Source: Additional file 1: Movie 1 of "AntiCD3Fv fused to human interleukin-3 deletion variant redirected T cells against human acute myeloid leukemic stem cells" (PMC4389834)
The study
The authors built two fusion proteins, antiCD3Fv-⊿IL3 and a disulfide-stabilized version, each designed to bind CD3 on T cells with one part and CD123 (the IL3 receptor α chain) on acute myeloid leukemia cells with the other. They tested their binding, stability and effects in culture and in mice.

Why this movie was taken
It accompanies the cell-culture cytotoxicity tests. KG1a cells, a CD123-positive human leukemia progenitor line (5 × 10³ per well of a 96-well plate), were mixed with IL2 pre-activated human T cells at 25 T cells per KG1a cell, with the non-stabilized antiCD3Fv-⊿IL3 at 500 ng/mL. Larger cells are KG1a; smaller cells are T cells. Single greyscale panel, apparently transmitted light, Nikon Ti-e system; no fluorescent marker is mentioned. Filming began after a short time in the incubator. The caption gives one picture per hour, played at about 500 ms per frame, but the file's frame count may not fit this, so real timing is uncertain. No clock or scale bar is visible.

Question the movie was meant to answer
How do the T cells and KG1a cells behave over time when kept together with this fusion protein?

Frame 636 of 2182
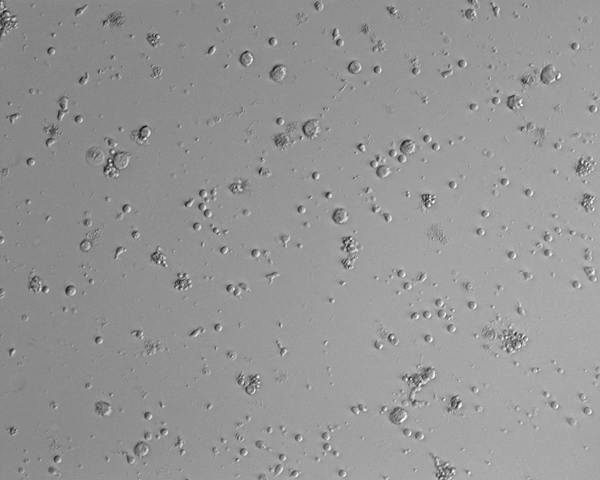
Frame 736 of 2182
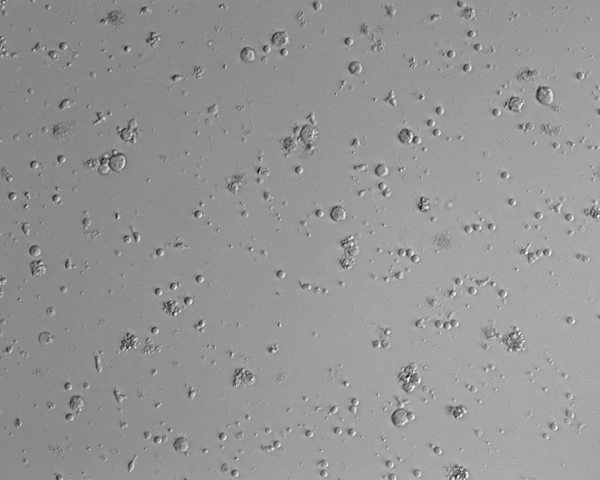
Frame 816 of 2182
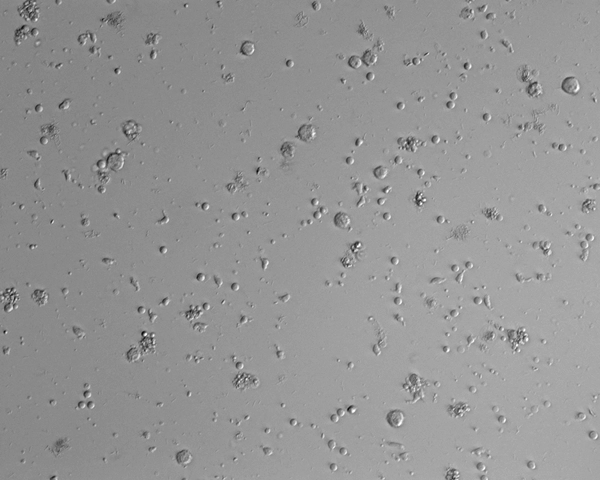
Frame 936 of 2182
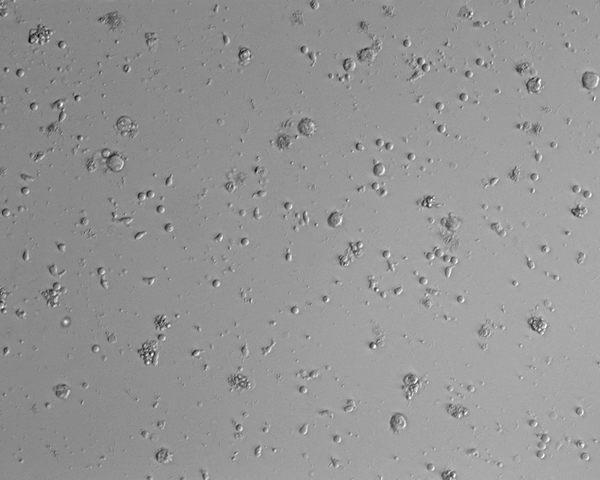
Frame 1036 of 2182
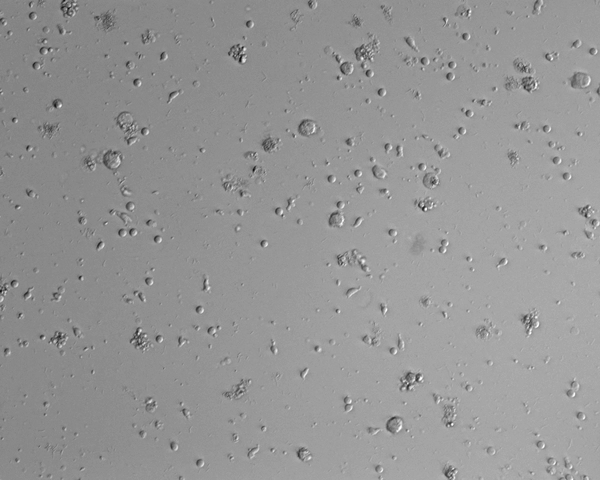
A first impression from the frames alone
Fine rods accumulate and late on appear as star-shaped tufts away from any corpse. Seen: fine rods are scarce at the start and dense by the end (about twentyfold in my summary count). New point: from about frame 2047, small tufts with radiating arms appear in open areas where no KG1a cell had visibly broken up, so they are not simply a corpse decaying in place. Inference: the rods may be sticking together (membrane fragments left by crawling T cells, DNA-bound debris, precipitated protein or crystals) or forming slow-growing microbial colonies. If they come from T cell trails, the background would record accumulated T cell crawling. If microbial, late deaths are confounded. The same rise in the companion movie does not settle this, because medium and handling may be shared.

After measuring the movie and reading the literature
Drifting rods increase and clump: possible bacterial contamination
In both killing movies (2 of 2), tiny rods that mostly do not stay put from one picture to the next become many times more numerous between the cells and gather in tufts, which looks most like slow bacterial contamination rather than trails left by T cells, but no stain, culture or cell-free control was available to prove it.

First, what could not be tested: no stain, culture, sequencing, cell-free well or fast imaging exists, so the identity of the rods is inferred.

The movie was meant to show T cells killing leukemia cells, but something else happens between the cells. The field starts almost clean and ends strewn with fine rods. Over 44 distinct pictures detections rise from 16 to 237, and in the companion movie from 6 to 372; pure noise gives none. The rise is therefore real in 2 of 2 movies. The claim about timing is not: tufts in open ground are present by pictures 4-5, long before frame 2047, and appear unmarked in Figure S1 D. Late tufts do grow from specks, in both of the two I traced.

The first reader's most interesting idea was that crawling T cells leave the rods behind, so the well floor would record their traffic. Trails should stay where they were laid. Only 270 of 2755 and 163 of 4377 rods are re-found in place one picture later, while late rods implanted at fixed places are recovered 43-69% of the time. Nor are rods denser where small cells had been in the main movie, although sampling is coarse. A small fixed fraction exists, but trails cannot explain most rods.

Growing crystals should lengthen, yet median length stays flat. The more stable protein's movie has more rods, a weak argument because contrast differs.

Bacterial contamination is the best reading, at about 70%: near-uniform loose rods that increase, often lie close together (1.3-1.7 times random at 6-10 px) and clump. Several results count against it or do not help. If pictures are hourly, the apparent doubling of 13-15 h is very slow, main has a plateau, and exponential growth fits little better than linear. Rods are denser beside clumps at the end, as shed debris would be. Close pairs may be sticking rather than dividing. No division was seen. Debris therefore keeps about 19%.

Slow contaminants mistaken for drifting debris are documented: Ralstonia insidiosa in hybridoma cultures. Nothing biological is left as new; what is added is that these two published movies carry such particles unreported.

Lysis and apoptosis in Figure 4 come from separate controlled assays and are not overturned. If the rods are microbes, late deaths in these movies cannot safely be credited to T cells alone.

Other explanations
1. Drifting debris, DNA-bound fragments or membrane shed by dying cells, about 19%. For: deaths throughout; rods denser beside large cells and clumps in the last picture (12 and 18 rods); near-linear rise not excluded. Against: straight rods of near-constant size; rise far from clumps as well (7.4 main, 14.0 movie 2 beyond 60 px). 2. Protein precipitate or crystals, about 7%. For: fusion protein in both wells; the plain form loses most binding in 72 h. Against: the ds form stays stable yet its movie has more rods, a weak point because contrast and field differ; rods do not lengthen. 3. Substrate-bound T cell trails, about 2%. Against: 270 of 2755 and 163 of 4377 re-found in place versus 43-69% for fixed implants; no excess on paths in main. The path test is coarse: one picture per step misses most of each path. 4. Focus, compression or noise, about 2% for the whole rise. Noise control zero; clear by eye; may inflate the first pictures.

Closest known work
Nearest, opened by passages: PMC7603027, Ralstonia insidiosa in hybridoma cultures, first seen as mobile 'black dots', later attached dots and biofilm; it warns that slow-growing extracellular bacteria may not change medium colour and are dismissed as debris in Brownian motion. Same: small mobile particles increasing and gathering among suspension cells. Differs: identified by 16S, TEM and genome; dots rather than visible rods; different cells. Left as new here: only the unreported presence of such particles in these two published movies and their counts; no new biology. Not opened, search openings only: PMC12384153 (optical detection of contamination in CAR T production), PMC11473597 (migrasome review), PMC3980275 (antibody aggregates in culture).

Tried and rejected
Exponential versus linear fits do not decide. Texture-area and dark-aggregate measures are dominated by cells and were not used as tuft counts; one chosen 'blank' site was occupied. One combined run returned nothing and was redone. The same-picture-plus-noise control (73-84%) was too easy and was replaced by implanted rods; the implants use late rods, and only 22-39% of them were detected, so that control is itself limited. Pair spacing cannot separate division from sticking. No full census of tufts and their origin was made. Orientation was not used because shaded contrast in main biases it. Two searches gave nothing close.

